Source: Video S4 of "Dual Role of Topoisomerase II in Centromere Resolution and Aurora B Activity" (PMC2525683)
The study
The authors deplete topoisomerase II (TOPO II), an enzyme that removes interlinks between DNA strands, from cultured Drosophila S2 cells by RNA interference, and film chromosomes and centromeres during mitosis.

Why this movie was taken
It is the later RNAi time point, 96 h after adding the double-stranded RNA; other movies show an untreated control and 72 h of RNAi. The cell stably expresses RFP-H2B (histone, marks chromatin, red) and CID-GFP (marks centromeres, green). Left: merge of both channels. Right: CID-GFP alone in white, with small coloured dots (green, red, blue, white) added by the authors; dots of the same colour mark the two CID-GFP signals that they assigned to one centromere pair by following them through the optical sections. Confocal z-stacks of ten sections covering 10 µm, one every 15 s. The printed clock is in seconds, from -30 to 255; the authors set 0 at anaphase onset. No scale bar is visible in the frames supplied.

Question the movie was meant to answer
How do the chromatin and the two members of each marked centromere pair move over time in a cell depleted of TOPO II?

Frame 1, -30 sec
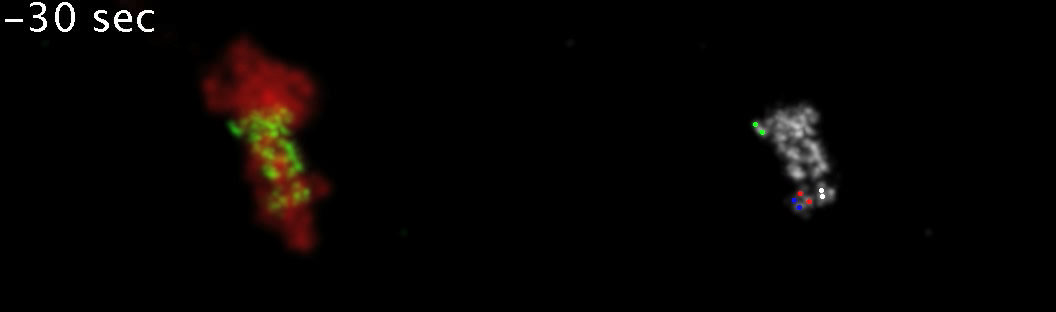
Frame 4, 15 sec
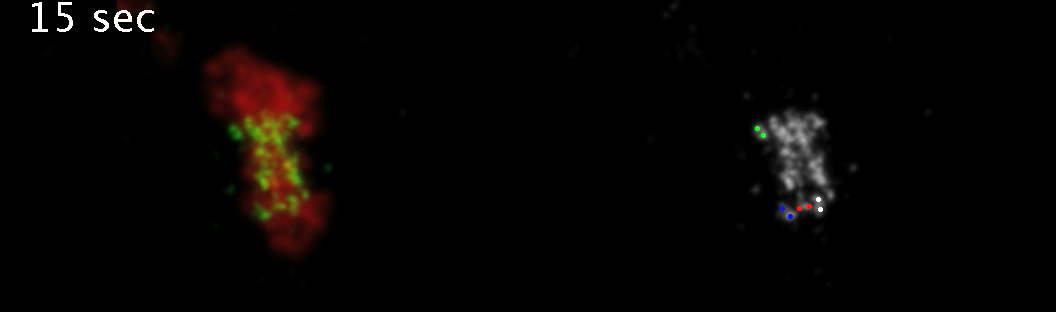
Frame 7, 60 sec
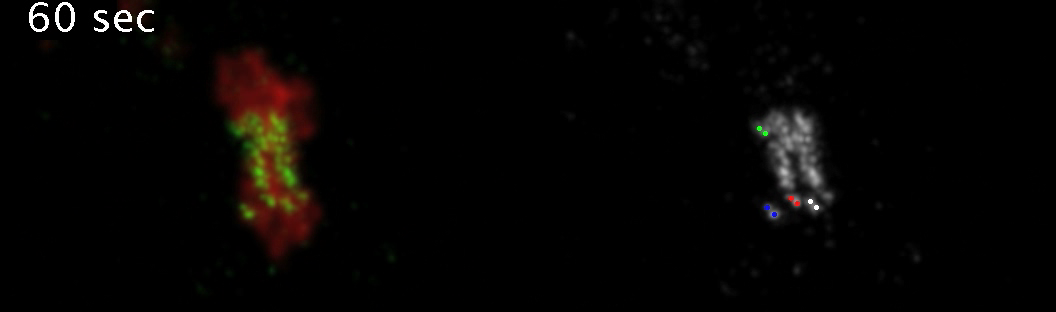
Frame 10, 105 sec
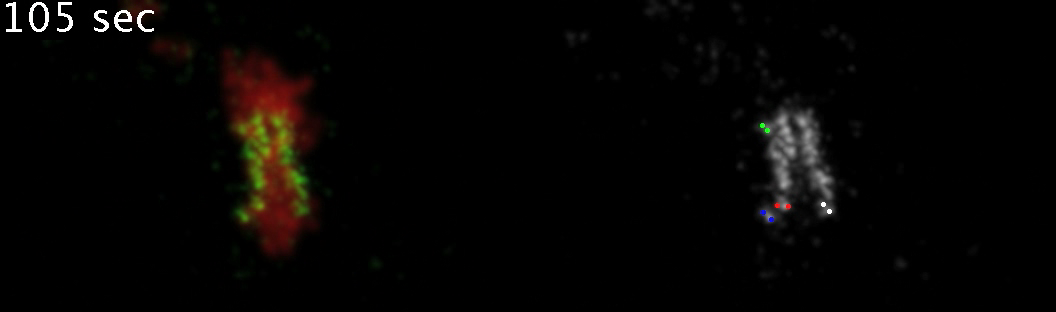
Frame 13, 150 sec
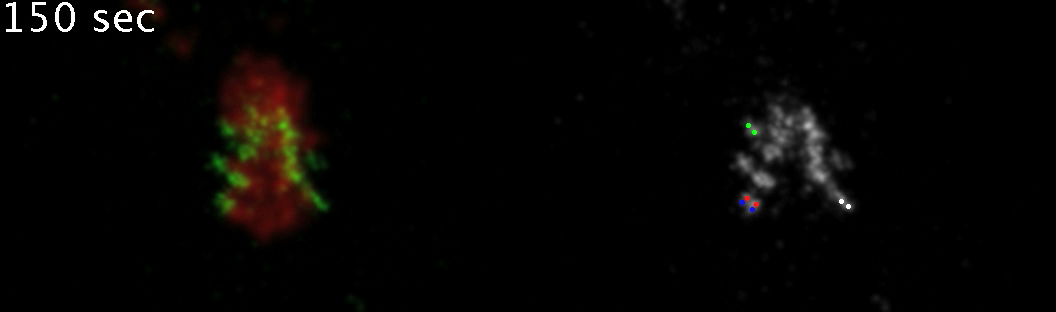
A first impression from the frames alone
Marked pairs lie along the plate rather than across it, yet the cell enters anaphase. Seen: at -30 s the marked pairs lie nearly parallel to the plate, and the green pair sits off its side. The earlier notes report that control sisters straddle the plate. Inference: these pairs lack bi-orientation before anaphase, so either the checkpoint is satisfied by same-pole attachments or error correction is weak. The fault would then arise before any anaphase arm linkage could matter.

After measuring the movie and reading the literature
Centromere pairs face one pole before anaphase
In one fly cell lacking topoisomerase II, the four marked centromere pairs each appear on one side of the metaphase plate around anaphase onset (two of them clearly, two close to the middle) and each travels to that side's pole, as the paper reports, but their exact tilt cannot be trusted because the whole centromere channel is stretched along a similar diagonal.

This movie shows no microtubules, checkpoint proteins or depth, so it cannot test same-pole attachment in this cell. What it can show is where the marked centromeres lie and go.

Normally the two sister centromeres of a metaphase chromosome face opposite poles, so each pair lies across the plate. In this one TOPO II-depleted cell, 12 of 12 measurements of the four marked pairs from -30 to 0 s lie 6-24 degrees from the plate axis. In the control movie 46 of 48 lie 71-90 degrees from it, so the method recognises pairs lying across the plate. Four of four pairs have both dots on one side of the fitted midline in frames 1-7 and later reach that side's pole, three left and one right. Green and blue are clearly off the midline; red and especially white are close enough that its error matters.

Some measurements speak against a simple reading. The red pair lies across the plate, at 86 degrees, in frame 4, and by frame 7 all four are oblique at 33-39 degrees. Pair tilt stays near 45-54 degrees in image coordinates throughout, although the plate turns by about 20 degrees. The undotted channel is stretched along a similar diagonal in 20 of 20 frames, and unmirrored in the two daughters. Most pairs show no dip between dots, though that test was not calibrated. The cause is unsettled: background specks are not consistently diagonal. A left/right symmetry test favoured opposite partners in three frames but was inconsistent in the control.

Of two other depleted movies with usable marks, one agrees: pairs in Video S6 sit on one side before onset, while both marked pairs in Video S2 disjoin.

The biological reading is the authors' own. They state that sister centromeres remain on the same side of the plate, print stills of this cell, and count 67% syntelic chromosomes per cell at 96 h. In other cells BubR1 and 3F3/2 disappear by anaphase, cyclin B falls, and Aurora B activity is reduced. The reader's two alternatives are thus both reported, together. Dismissing DNA linkage goes too far: the authors propose links between sister centromeres as the defect. Top2 mutant fly brains did not show whole unseparated chromosomes.

I judge same-side position around anaphase onset probable for these four pairs and already published. The precise tilt is unreliable. Only the fixed-diagonal caveat is new.

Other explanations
(1) Imaging anisotropy. For: one image-fixed diagonal in 20 of 20 frames and in both daughters, no dip between most dots; Video S2, and control S1 even in frames 46-52 after its sisters part, also show many ellipses near 38-50 deg, so it may be general to these recordings or partly a coarse-pixel bias of the measure. Against: background specks were round or inconsistent in direction, the red channel only weakly elongated, the fine-scale power test gave no consistent axis, and Video S10 was near round, though interphase nuclei dominate it. Cause (section shift, or Huygens deconvolution stated) is inferred. Probability that it shapes the measured tilt about 0.6; that it makes single or neighbouring centromeres look like marked pairs about 0.2. (2) Tilt across the plate through z: the needed 3D angle test cannot be run on a projection; co-segregation argues against it if the pairs are assigned correctly; about 0.1. (3) Mispaired neighbours, true sisters in opposite columns: columns are about 26-31 px apart at frames 7, 9 and 10 (frame 8 fit failed), roughly 1 um by the Figure 2D bar, like control sisters. In a check left/right profiles matched better than shifted ones in frames 7, 12 and 13 (zero-lag r 0.71, 0.37, 0.54), which favours this rival, but not in frames 8-11 and 14, and the test gave no consistent match in the control, so it is uncalibrated; about 0.25. (4) Checkpoint slippage: loss of BubR1 and 3F3/2, cyclin B loss and a normal mitotic index speak against it; but Figure S6C shows more prometaphase and fewer metaphase cells; not tested in this cell; below 0.1. Rivals 1 and 3 overlap.

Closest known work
PMC2525683 (source, opened) is the nearest: same claim, same movie, with attachment, checkpoint and Aurora B evidence. Left as new: only the angle numbers and the image-fixed diagonal, a technical caveat. PMC4207652 (opened in passages): Top2 mutant fly brains show bridges but never whole lagging chromosomes with unseparated sisters; differs from S2 cells. PMC4686852 (opened in passages, a check, which did not reach the main result; abstract opening): attachment suffices to satisfy the human checkpoint when wrong attachments are stabilised; same principle, other perturbation and species. PMC1762334 (abstract only): PIASgamma loss in human cells gives a checkpoint-dependent metaphase block instead. PMC3271067 (abstract only): syntelic chromosomes in yeast are sensed by the tension checkpoint, unlike here.

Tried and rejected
Left/right profile symmetry of the CID columns: inconsistent in the control, wrong midline in main frame 8, better than shifted profiles in frames 7, 12 and 13 only; undecided. Fine-scale power anisotropy: no consistent axis. Background-speck shape: few specks, inconsistent, not systematically diagonal. Video S10 as anisotropy control: near round but dominated by interphase nuclei. CID dots per pole not counted: equal or paired segregation would give similar totals. Needed but not run, no calls left or no data: dip test on the control, signed side-of-plate in the control, 3D angles, quantitative angles in Videos S2 and S6, microtubules and checkpoint proteins in this cell.

